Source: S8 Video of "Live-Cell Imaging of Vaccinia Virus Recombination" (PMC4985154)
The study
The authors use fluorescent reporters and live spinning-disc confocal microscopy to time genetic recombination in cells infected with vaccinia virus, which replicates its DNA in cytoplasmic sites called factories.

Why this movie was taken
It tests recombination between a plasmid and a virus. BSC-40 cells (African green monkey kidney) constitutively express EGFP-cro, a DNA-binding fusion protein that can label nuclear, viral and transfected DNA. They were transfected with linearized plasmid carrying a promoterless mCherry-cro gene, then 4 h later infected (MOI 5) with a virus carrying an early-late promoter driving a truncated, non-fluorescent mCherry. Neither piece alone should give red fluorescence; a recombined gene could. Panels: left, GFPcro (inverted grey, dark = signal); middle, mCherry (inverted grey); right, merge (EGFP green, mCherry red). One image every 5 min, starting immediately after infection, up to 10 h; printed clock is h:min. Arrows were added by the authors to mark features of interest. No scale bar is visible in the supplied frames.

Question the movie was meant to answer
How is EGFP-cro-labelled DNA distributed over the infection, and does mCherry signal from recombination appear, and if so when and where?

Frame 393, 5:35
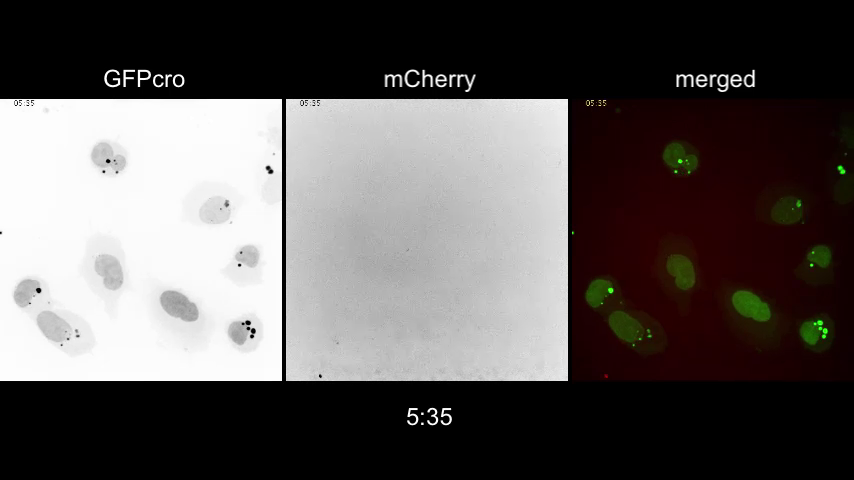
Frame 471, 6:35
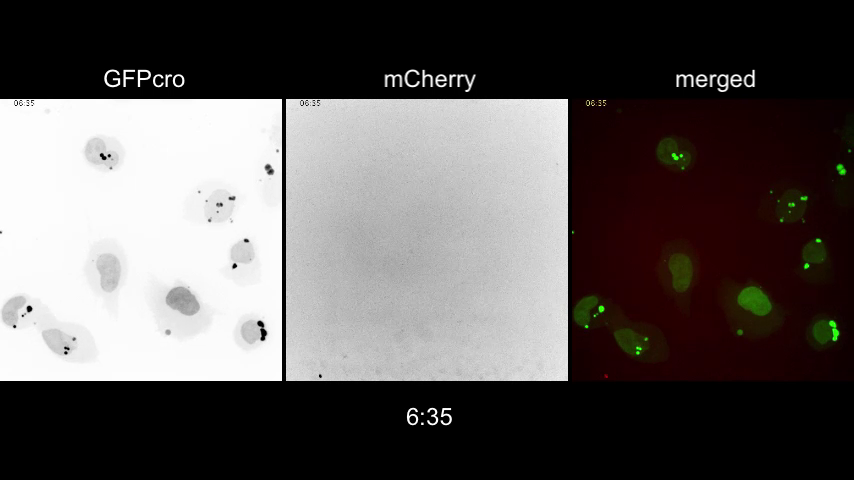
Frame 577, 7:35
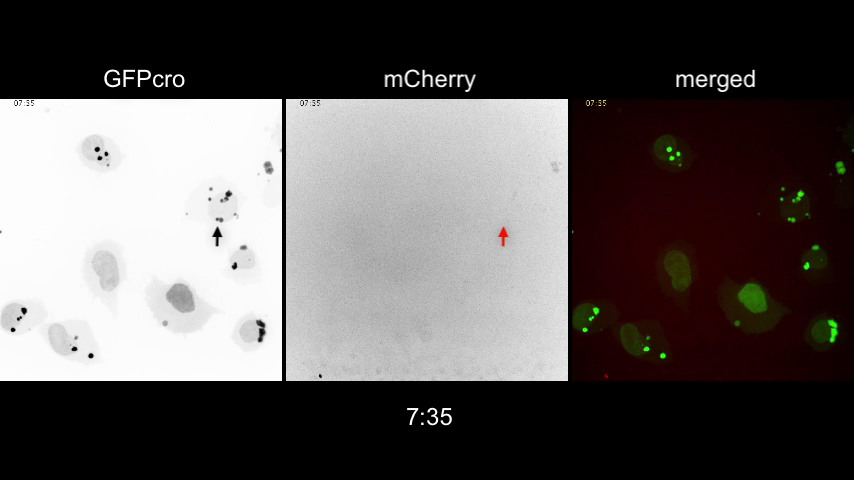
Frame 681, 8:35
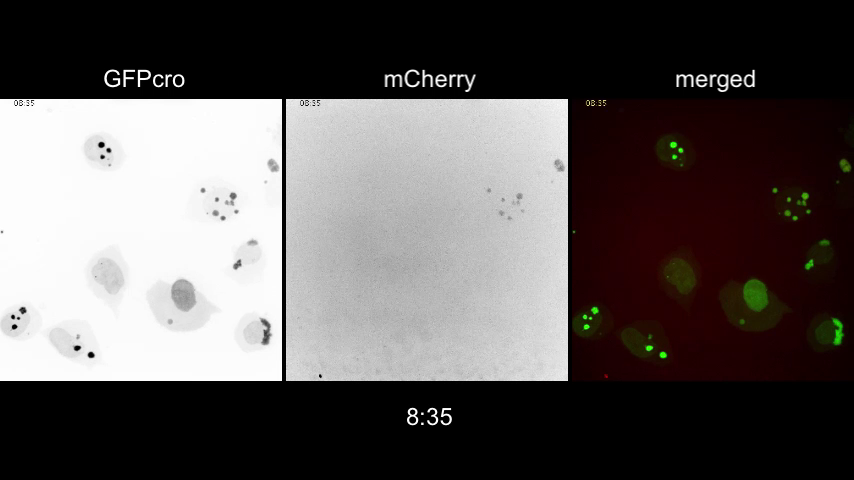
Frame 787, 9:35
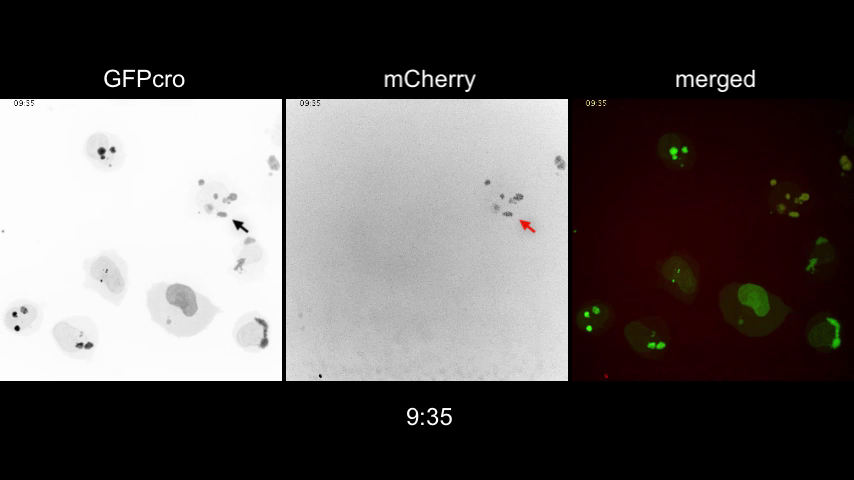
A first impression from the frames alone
One DNA body pales and stays small for over four hours beside factories that grow. Seen: the originally dense plasmid-like pair becomes pale and granular by about 5:45. A small pale, partly double body then stays near the nucleus to 10:00, while bodies a fraction of a nuclear length away become large and dense; no clear mCherry appears. Established: transfected plasmid can be copied in vaccinia factories. Inference: if the pale body is the old plasmid, it is not being amplified or absorbed although replication occurs nearby, so some plasmid may be kept out of factories by a membrane, chromatin or aggregation. That could explain why plasmid plus factory does not guarantee recombination. Identity across all frames is not proven.

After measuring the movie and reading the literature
Old plasmid clump fades beside growing virus factories
In one infected cell, two clumps that are probably transfected plasmid can be followed for about eight hours, ending small and pale while separate virus factories grow close by, but much of the fading is shared with the cell's nucleus and nothing shows what keeps the clumps apart.

Limits first: no plasmid-specific tag, replication marker, membrane marker, z-stack or second plasmid movie is available. Copying, wrapping and cause are therefore untested, and the main track is one cell of four examined.

The lower-left cell begins with two dense bodies by its nucleus. Since they precede any factory, the authors' rule makes them transfected DNA. Three plasmid-free movies lack such bodies at their start: 0-3 detected objects against 11 here.

The first reader could not prove identity across frames. It now holds. A joint link follows both bodies from 2:00 to 5:50, and a backward track holds the pale body from 10:00 to about 4:05; the two overlap. New factories start as separate dots at another nuclear edge.

The contrast is real. From 5:22 to 10:00 the pale body fell from 2564 to 600 units; a neighbour rose from 475 at 5:07 to at least 8352 at 9:11. No merger was visible.

Several measurements weaken the reading. The nucleus of the same cell fell from 55 to 26 between 5:45 and 10:00, about 59% of the body's logarithmic fall. Body/nucleus still dropped from 39 to 23, but unevenly. General bleaching, or limited EGFP-cro moving to viral DNA, explains over half the paling. Paling also began by 4:10, before the stated window. Small dots near the nucleus before 2:00 leave open that some plasmid seeded or entered factories.

Other cells do not give one rule. By eye, the authors' cell keeps a similar pale pair to 7:30, yet becomes strongly red. The far-left cell keeps a dense body and is weakly red. The top cell is unresolved, and a possibly old body there may have grown. So a persistent body does not by itself explain missing recombination. In the lower-left cell both body and factories are at mCherry background (0.04 and 0.70, noise SD 1.5); because mCherry-cro spreads, a negative cell says nothing about one body.

Verdict: the observation is confirmed; 'not visibly amplified or absorbed' is supported in 1 of 4 cells; exclusion by membrane, chromatin or aggregation is untested.

Figs 5B and 6 were viewed: the first prints this cell unmarked, the second plots only timing. I found nothing in the paper on the bodies' fate. The nearest paper, De Silva and Moss, saw plasmid only in factories at 12 h; stable wrapped plasmid is known in uninfected cells. What is left as new is one track. The decisive test is a plasmid tag with I3, EdU and Emerin or BAF.

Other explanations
Not exclusive, so they do not sum to 1.
1. Membrane or BAF wrapping (exclusome-like): 0.2. For: known for plasmid in uninfected cells (PMC10559310). Against: no marker here; vaccinia B1 kinase counteracts BAF (abstracts).
2. Transfection-reagent/DNA aggregate: 0.3. For: dense, compact, present at time zero. Against: EGFP-cro reaches it. Not separable from rival 1 here.
3. Bleaching or label competition alone: 0.25. For: nuclear fall covers about 59% of the fall. Against: ratio drops 39 to 23 and area shrinks, though area at a fixed threshold also falls with brightness.
4. Degradation, or shedding of plasmid into factories: 0.25. For: loss starts before factories; small dots near the nucleus before 2:00 lie where factories later arise. Against: no fragment seen travelling.
5. Focus drift: 0.1. Persists for hours while neighbours stay sharp; no z-stack.
6. Identity swap: 0.03. Contradicted by checks.
7. Stalled viral factory: 0.07. Present in the first hours, and such bodies are missing at the start of plasmid-free movies.

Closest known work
Nearest: PMC1079961 (opened), De Silva and Moss. Transfected lacO plasmid in vaccinia-infected HeLa cells was exclusively in factories at 12 h, grew there, and not every factory of a cell had it; they presume plasmid diffuses in and is captured. Same: transfected plasmid, infection, live imaging. Differs: virus-made plasmid-specific label, infection 24 h after transfection, live images from 5.5 h; no persistent outside body described. Left as new: one end-to-end track of a time-zero body that stays outside visible factories.
PMC10559310 (opened): membrane-wrapped stable plasmid foci in uninfected cells; no poxvirus.
PMC6964908 (opened by keyword): factories mix poorly; states any transfected DNA is replicated in factories; no body fate found.
PMC9415595 (opened by keyword): review; co-transfected DNA is delivered premixed into factories.
PMC12724269, PMC8776997 (openings only, not opened): BAF restricting vaccinia; live lacO plasmid in uninfected cells.
PMC4985154: source, opened.

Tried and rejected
Identity swap: rejected by checks. Early pair measures missed many frames and single-body trackers jumped before 4:05; replaced by the joint link, whose final jump at 5:55 is discarded. A check returned nothing and was rerun as a check. First mCherry positive control probably measured the drawn arrow; replaced with colour-masked values. Left-edge spot as bleaching control: unstable in view; nuclei used. Authors' cell: automatic tracking failed after 4:23; now followed only by eye, so given as suggestive. Top cell: viewed at every third time point, unresolved.

